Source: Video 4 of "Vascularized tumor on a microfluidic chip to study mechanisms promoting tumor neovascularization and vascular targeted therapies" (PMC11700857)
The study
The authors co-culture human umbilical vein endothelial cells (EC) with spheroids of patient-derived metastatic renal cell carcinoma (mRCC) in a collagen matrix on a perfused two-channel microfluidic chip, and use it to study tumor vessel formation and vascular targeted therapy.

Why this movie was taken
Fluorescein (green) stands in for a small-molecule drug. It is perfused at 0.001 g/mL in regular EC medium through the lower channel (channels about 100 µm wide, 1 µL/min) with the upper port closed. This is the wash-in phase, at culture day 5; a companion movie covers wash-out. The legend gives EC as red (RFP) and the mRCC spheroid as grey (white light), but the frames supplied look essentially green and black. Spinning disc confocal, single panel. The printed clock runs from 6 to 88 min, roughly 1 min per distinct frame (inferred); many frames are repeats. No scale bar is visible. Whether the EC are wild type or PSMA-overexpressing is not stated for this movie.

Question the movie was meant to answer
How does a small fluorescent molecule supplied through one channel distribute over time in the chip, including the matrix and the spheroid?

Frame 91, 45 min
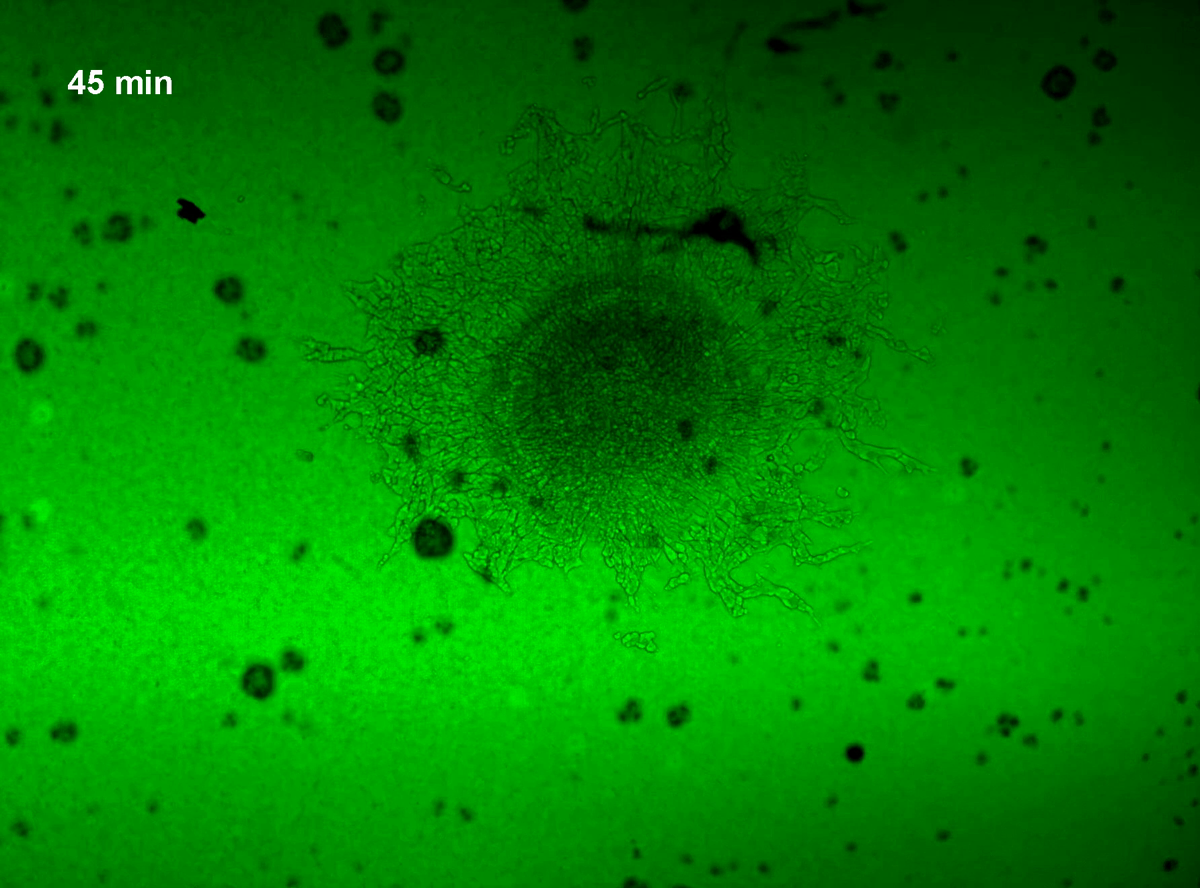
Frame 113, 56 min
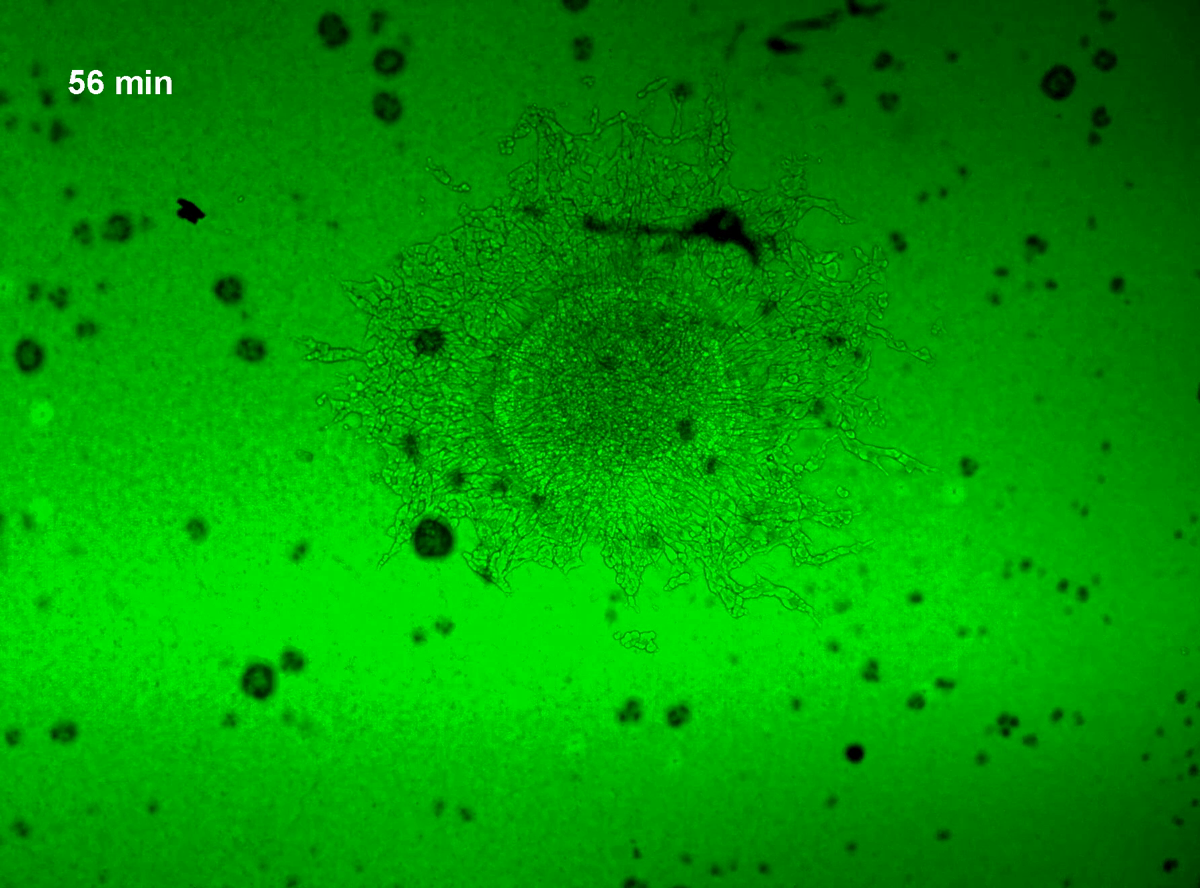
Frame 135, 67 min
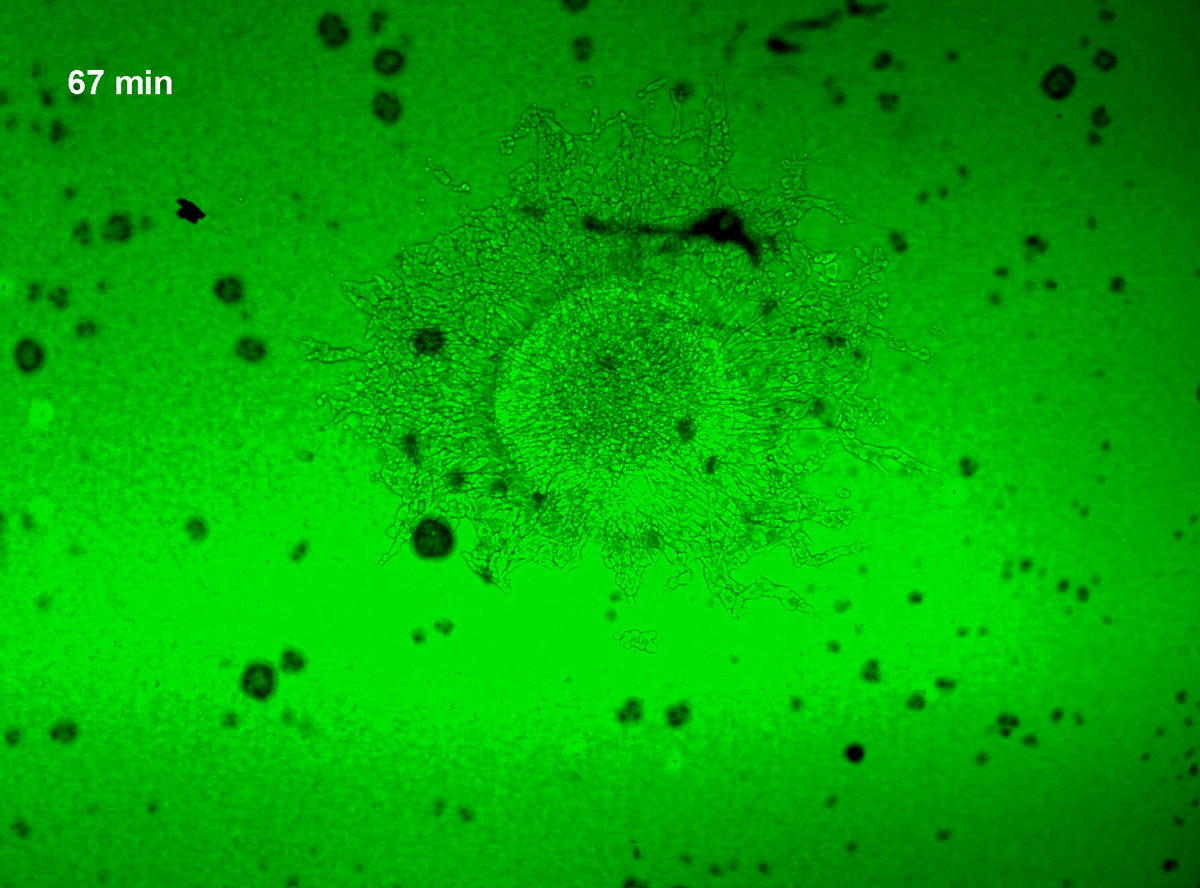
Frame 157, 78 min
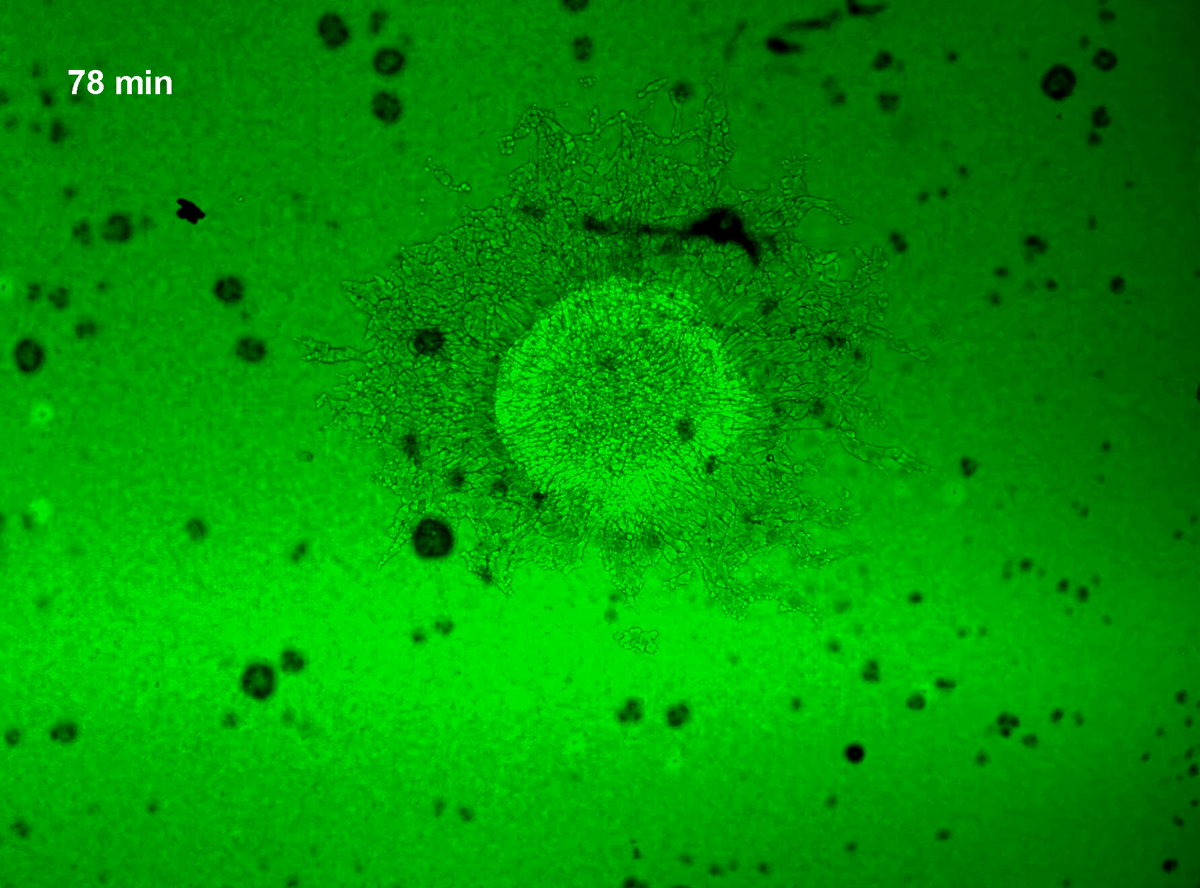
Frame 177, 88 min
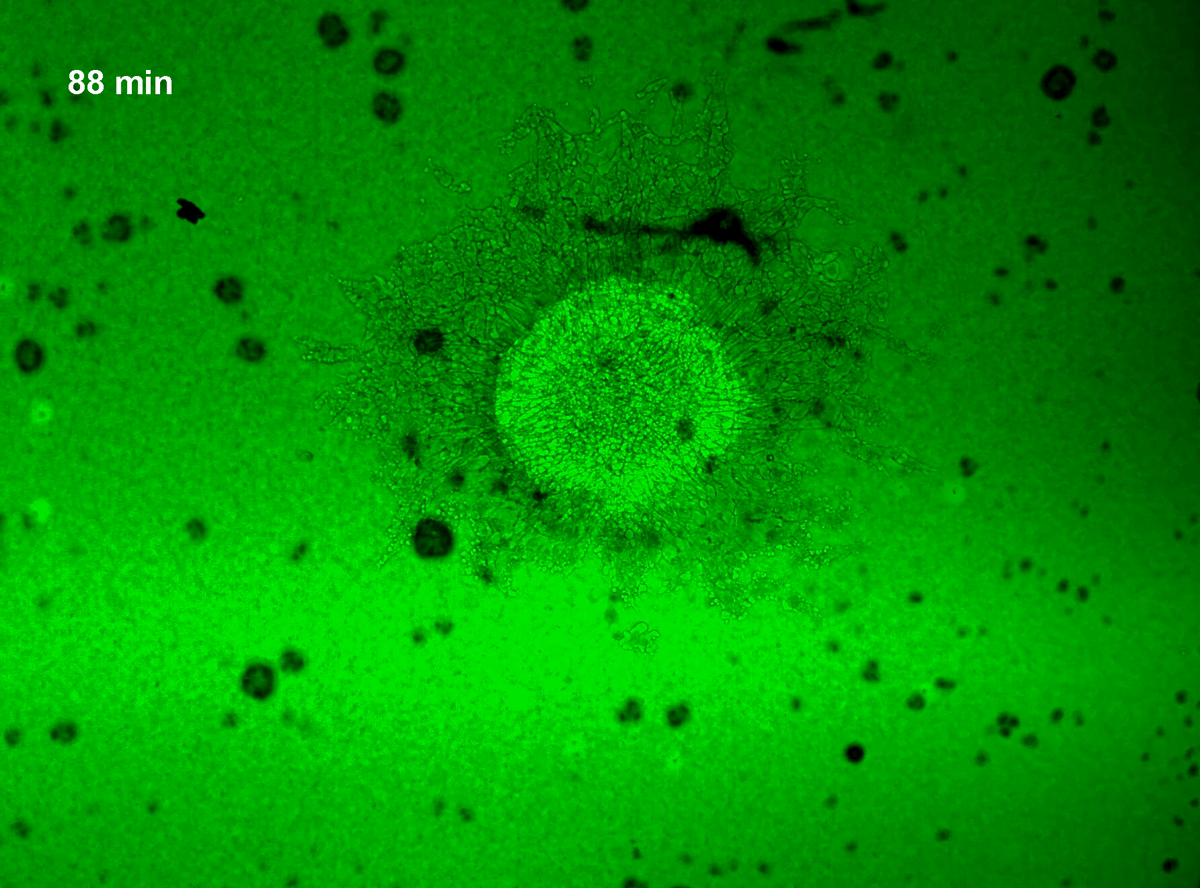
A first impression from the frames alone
Contrast inversion: the compact tumor mass becomes brighter than most of the gel that fed it. Seen: a body that was black at 17 min outshines nearly all the gel except the supply band by 88 min, and its core and rim even out while the outer edge dims slightly. Established: dense tissue with narrow, winding spaces exchanges small solutes slowly. Inference: slow exchange may be enough. However, a spheroid that excluded dye from its cells should hold less dye per volume than open gel even at equilibrium, so near-equality at 67 min and a very small loss afterwards leave room for dye entering or binding cells.

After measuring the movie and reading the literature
Tumor ball keeps dye after gel dims
In one chip, a ball of kidney cancer cells fills slowly with a small green dye until it is about as bright as the gel around it, and then stands out because the gel loses brightness faster than the ball does.

Untested first: nothing here shows where the dye sits. That needs an impermeant tracer, a transport blocker, a viability stain and calibrated depth sections. This is one spheroid on one chip.

Dye from the lower channel spreads through the collagen and enters the compact tumor ball late. At 45 min its rim is brighter than distant gel in 0 of 24 sectors; at 67 min in 12, at 88 min in 17. The core goes 0, 6, 15. So the inversion is real but incomplete: 7 of 24 rim sectors never cross, and "nearly all the gel" overstates it.

Two things make the crossing. Up to 67 min the ball fills. After about 70 min the gel loses signal: from frame 141 to 177 it falls more than the rim in 18 of 24 sectors, and the rim rises in none. The right gel alone drops from 207 to 126 in about 8 min while the core moves 161 to 158. Drift is 0.1 px or less. Why the gel fell is unknown; an earlier dip suggests unsteady supply (inference).

Wash-out, apparently of the same spheroid, carries this further: the ball outshines gel in 24 of 24 sectors and empties from its edge inward. Against a clean contrast, the lower gel band decays as fast as the rim (13.6 and 13.1 min), and some dye returns at 111-117 min. The paper already states and plots this retention. Its 90 min panel shows no clear inversion; neither supplement nor text passages describe one.

Is slow exchange through gaps enough? Slow exchange is supported; "enough" is not settled. A diffusion model gives 1.6-10.5 µm²/s over plausible scale, ring and clock choices, with partition 1.0-1.7. Free fluorescein is at 400-500 (established knowledge), and DMSO in spheroids about 90. Excluded dyes elsewhere fill gaps in minutes and leave cells dark. A partition fixed at 0.3 fails during loading but is only mildly worse during wash-out. Bright cell-like patches with dark outlines fit dye in cells, but were not counted, may be refraction, and a texture test was inconclusive. The loose outgrowth did not hold dye visibly, and fluorescein in glioma is described as extracellular. I put dye in or on cells at about 0.55, with non-linear signal at high concentration a serious bias.

What remains beyond the paper is small: an early view of known retention, and a testable question about where the dye is held.

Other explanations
1. Slow exchange in gaps alone (first reader's possible sufficient cause). For: slow outside-in emptying; wash-out tolerates partition 0.3 moderately. Against: wash-in does not, if display is linear. About 0.25.

2. Non-linear dye signal. Feed 1 mg/mL, about 3 mM (my conversion); cuvette signal fell above 20-30 µM in PMC3309141, although that paper says inner-filter effects matter little at the microscale. Could inflate partition. Against as sole cause: gel shows no rise at the start of wash-out, and the body glows when nearby gel reads zero. Sole cause 0.05; bias on partition 0.5.

3. Out-of-focus or refracted light. Against: no drift or large sharpness loss, body glows alone. About 0.05 for the inversion; still open for single-cell polarity.

4. Organic-anion transporter uptake. For: 6-carboxyfluorescein enters OAT1/OAT3 HEK cells. No expression data or inhibitor here. About 0.1.

5. Damaged or dead cells taking up dye. For: dead cores accumulate dye; lower outgrowth looks blebbed late, not counted. No viability stain. About 0.2 as contributor.

Shares overlap because mechanisms can coexist.

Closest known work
NEAREST: PMC11700857 (source, opened, passages): reports and plots spheroid retention of fluorescein. Left as new: only the early crossing during wash-in and an uncalibrated kinetic estimate from one spheroid.

PMC8795241 (opened, passages): hydrophilic dyes in living spheroids fill gaps within minutes; living cells dark, dead cores bright. Same geometry, different dyes and speed.

PMC10966163 (opened, passages): same kind of spherical diffusion fit; DMSO, about 90 µm²/s up to 500 µm diameter, neural cells, permeant solute.

PMC10242067 (opened, passages): fluorescein in glioma extracellular with dark cells; opposes the cell-entry reading.

PMC5446775 (opened, passages): 6-carboxyfluorescein uptake by OAT1/OAT3 HEK cells, none visible in empty-vector cells; related dye only.

PMC3309141 (opened, passages): fluorescein non-linearity at high concentration.

PMC8650096 and PMC7677310 (opened; no fluorescein passage found). PMC9234035 (hypericin in glioma spheroids; listing only, not opened).

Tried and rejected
Drift or refocus: not seen.
Supply-band clipping as sole cause: clipping is real, but left and right gel at tumor height lie below it.
Uniform first-order exchange: clearly worse in wash-out (rms 17 against 10), only slightly worse in wash-in (about 11-14 either way), so wash-in does not separate the models.
Fixed partition 0.3: rejected by wash-in, only mildly disfavoured by wash-out.
Offsets of 0-30 units, ring choice, pixel scale and clock scale: D ranges 1.6-10.5 µm²/s. In- and out-partition differ (1.0-1.2 against 1.25-1.7), so no single linear model fits both well.
Skewness for bright cells versus bright gaps: near zero, changing sign; inconclusive.
Retention in loose outgrowth: not seen; out-of-focus gel makes it indecisive.
My earlier wording that the inversion is "mostly the gel" was too wide: half of rim sectors crossed before the gel fell.

